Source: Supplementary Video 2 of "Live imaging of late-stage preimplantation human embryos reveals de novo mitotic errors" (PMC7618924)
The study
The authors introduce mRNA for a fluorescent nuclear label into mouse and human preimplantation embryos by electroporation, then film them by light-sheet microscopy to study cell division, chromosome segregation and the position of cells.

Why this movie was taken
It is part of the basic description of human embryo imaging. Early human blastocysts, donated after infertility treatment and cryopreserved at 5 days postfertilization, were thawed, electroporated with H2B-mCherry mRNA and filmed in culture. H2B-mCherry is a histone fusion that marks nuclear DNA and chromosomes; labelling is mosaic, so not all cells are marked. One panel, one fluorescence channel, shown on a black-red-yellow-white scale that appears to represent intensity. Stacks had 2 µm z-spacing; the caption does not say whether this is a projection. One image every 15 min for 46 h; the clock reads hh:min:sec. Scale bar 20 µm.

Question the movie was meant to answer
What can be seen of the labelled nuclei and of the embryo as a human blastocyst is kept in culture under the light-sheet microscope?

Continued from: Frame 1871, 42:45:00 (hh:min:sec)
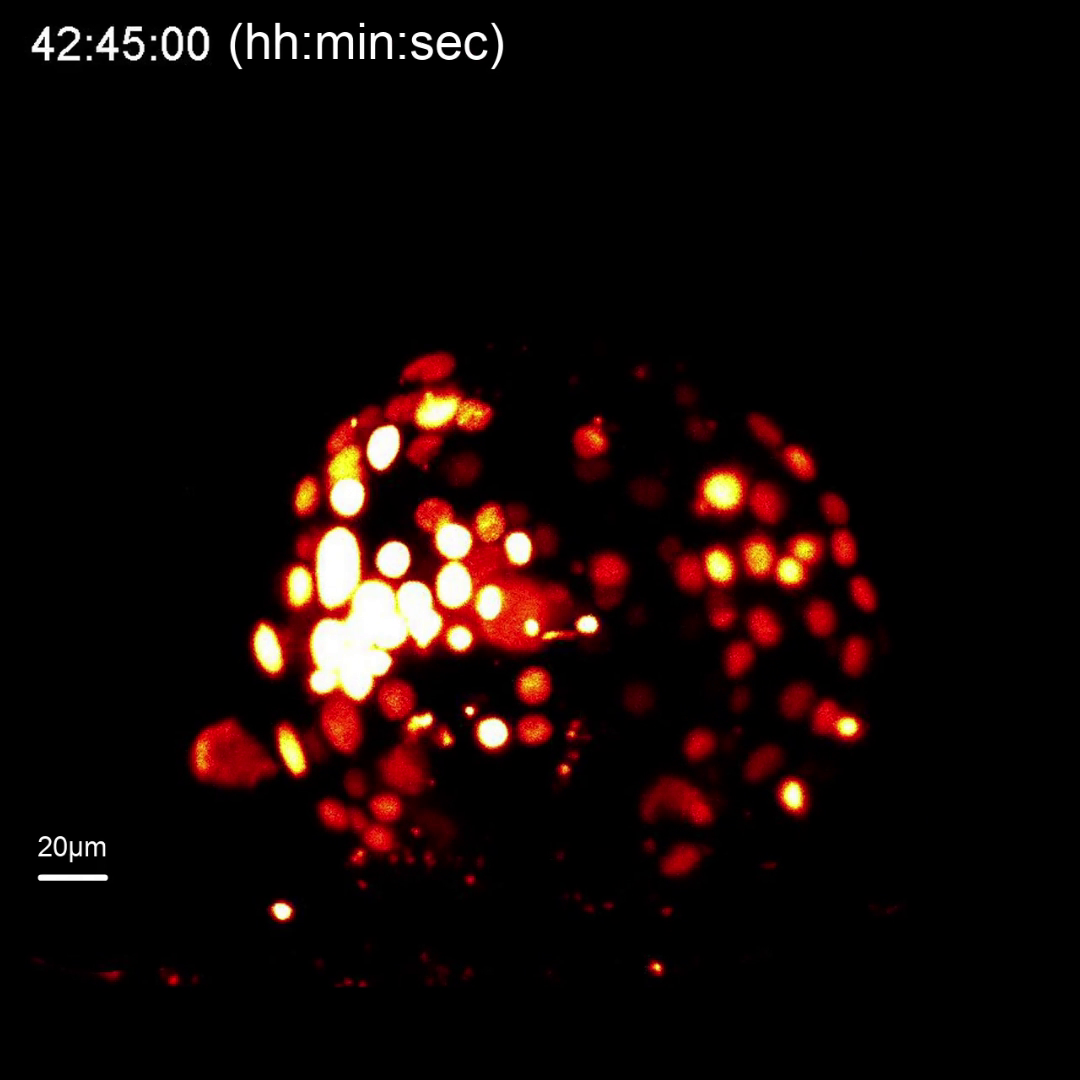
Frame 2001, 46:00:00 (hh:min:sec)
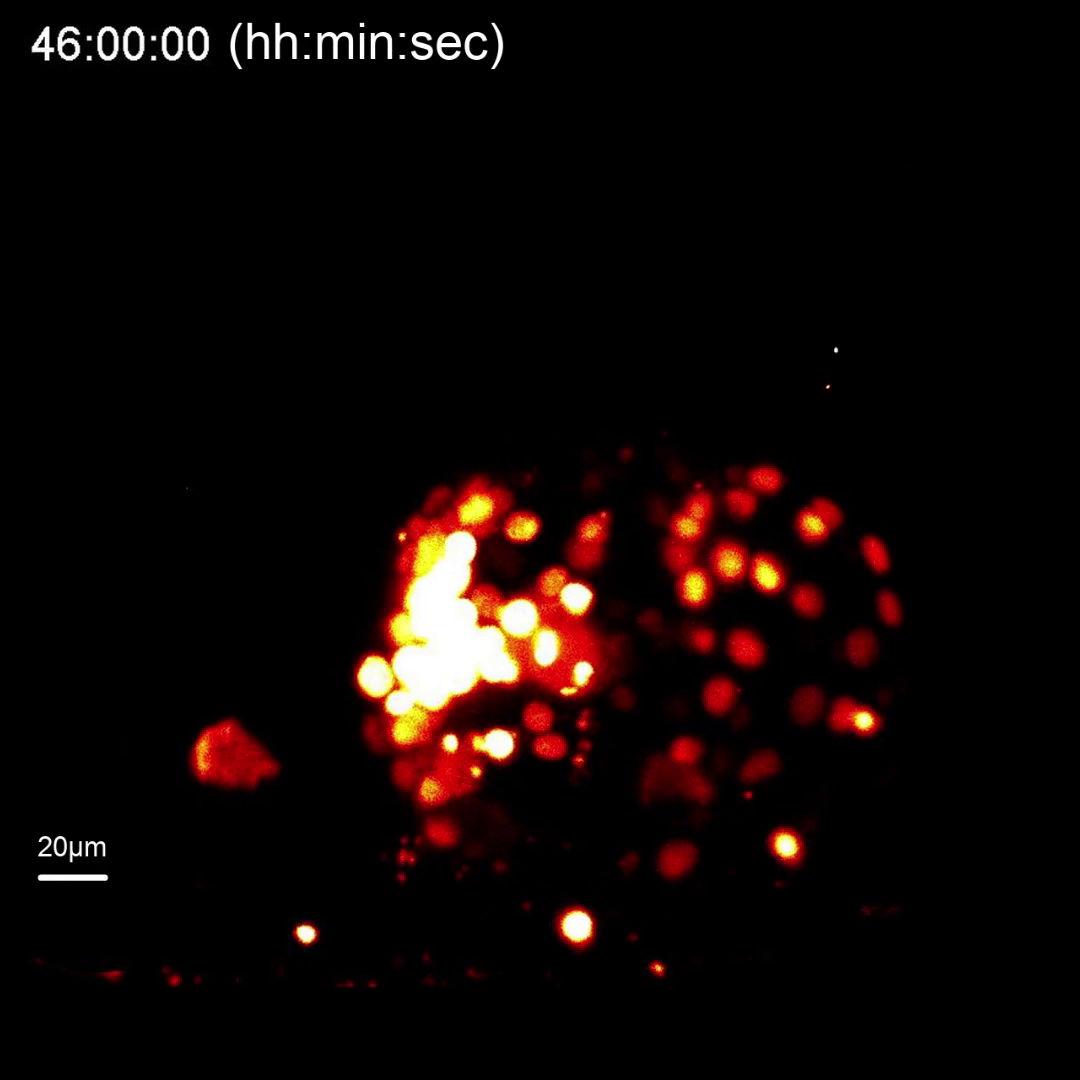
The blastocyst now leaks more often, so its seal probably recovers only briefly after the deep collapse. It fills to about 188 µm wide at 43:15, then contracts partly by 43:30, its upper wall falling about 23 µm within 15 min. It regains about 184 µm by 45:15, contracts slightly, then shrinks abruptly after 45:45 to 156 by 121 µm at 46:00, losing perhaps half its volume. With the fall at 39:45, that makes three collapses in little more than six hours, after 18 h without one, which suggests weakened or unfinished junctions, though a contractile wall could contribute. Most wall nuclei stay intact.

The probable inner cell mass packs at the 43:30 collapse and stays crowded through refilling, then compacts further.

A wall cell opposite it probably divides: one nucleus is compact and bright at 44:15, then a pair about 9 µm apart from 44:45, still present at 46:00. The body at the end of the strand never forms daughters, which argues against a bridged division.

Bright round bodies lie below the embryo, one present from 43:30 and another new at 46:00; they are perhaps expelled cells or drifting debris.

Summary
A blastocyst inflates when its trophectoderm pumps ions into the cavity, water follows, and tight junctions hold the fluid. Here the embryo repeatedly filled, leaked and resealed. H2B-mCherry accumulated in many nuclei over the first hours as the rim widened from about 135 to 170 µm by 05:45. Large collapses began at 06:00, 13:00, 21:15 and 39:45, followed by partial ones at 43:30 and 46:00. Refilling after each of the first five implies that the trophectoderm resealed and probably resumed pumping. Wall nuclei crowded and rounded during collapse, then spread and flattened, as expected if their cells recoil and restretch.

A bulge by 12:45, its return by 17:00 and loss of the waist at 19:30 suggest hatching, but the zona is unlabelled. Inflation from 21:30 to 39:30 reached about 248 µm while more than a dozen trophectoderm cells probably divided, three of them nearly together at 30:15–31:15. From 28:45 a bright, cohesive nuclear group, probably inner cell mass, persisted at one side. The embryo ended about 156 µm wide.

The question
The movie partly answers it. It clearly shows labelled nuclei persisting, cells dividing and the embryo cycling through expansion and collapse for 46 h. Volume changes are clearest at 05:45–06:15, 21:00–21:15 and 39:30–39:45. Chromosome separation is clear at 05:45, 12:00–12:15, 18:00–18:45, 33:00 and 36:15–37:00. No lagging chromatin is resolved between separating sets, though a speck lay beside the plate at 11:45–12:00.

Mosaic labelling, 15-min intervals, overlap and saturated signal prevent full counts, reliable lineages or detection of small segregation errors. Overall brightness also jumps at 16:30 and 40:00 for imaging reasons, so it cannot be read as reporter gain or loss. Hatching, cell death and inner cell mass identity remain inferences. Without an unfilmed or unelectroporated control, one embryo cannot show whether thawing, electroporation or imaging altered its behaviour.

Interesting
1. Collapse is not simply triggered by division. Mitosis preceded the first two collapses, but none was clear before the third, and about a dozen between 24:45 and 37:00 caused none. Local junction failure or contraction under tension could explain this. I am fairly confident of the mismatch, though unlabelled divisions are missed. Filming a junction marker with cavity pressure, while inhibiting myosin, would test it.

2. Large diffuse bodies carry H2B outside compact nuclei. One stays with the embryo; another holds its place when the embryo shifts at 19:30 and is left outside by the collapses at 21:15 and 39:45. They could be arrested or dying cells, perhaps excluded. From about 30:15 a thin strand joins the retained body to a compact one, resembling the cytoplasmic strings known in human blastocysts [PMC9366165], along which bulb-like vesicles have been reported to move [PMC10366360]. Confidence is moderate for exclusion, low for identity and for the strand. Membrane, DNA and viability dyes would help.

3. Compact, lobed nuclei near the bright group persist without forming daughters (22:15–23:00, 32:30–39:30), suggesting cell death or failed mitosis. Confidence is moderate. A caspase reporter, faster imaging and final NANOG, GATA6 and GATA3 staining could distinguish fate and lineage, including whether the group is polar trophectoderm.

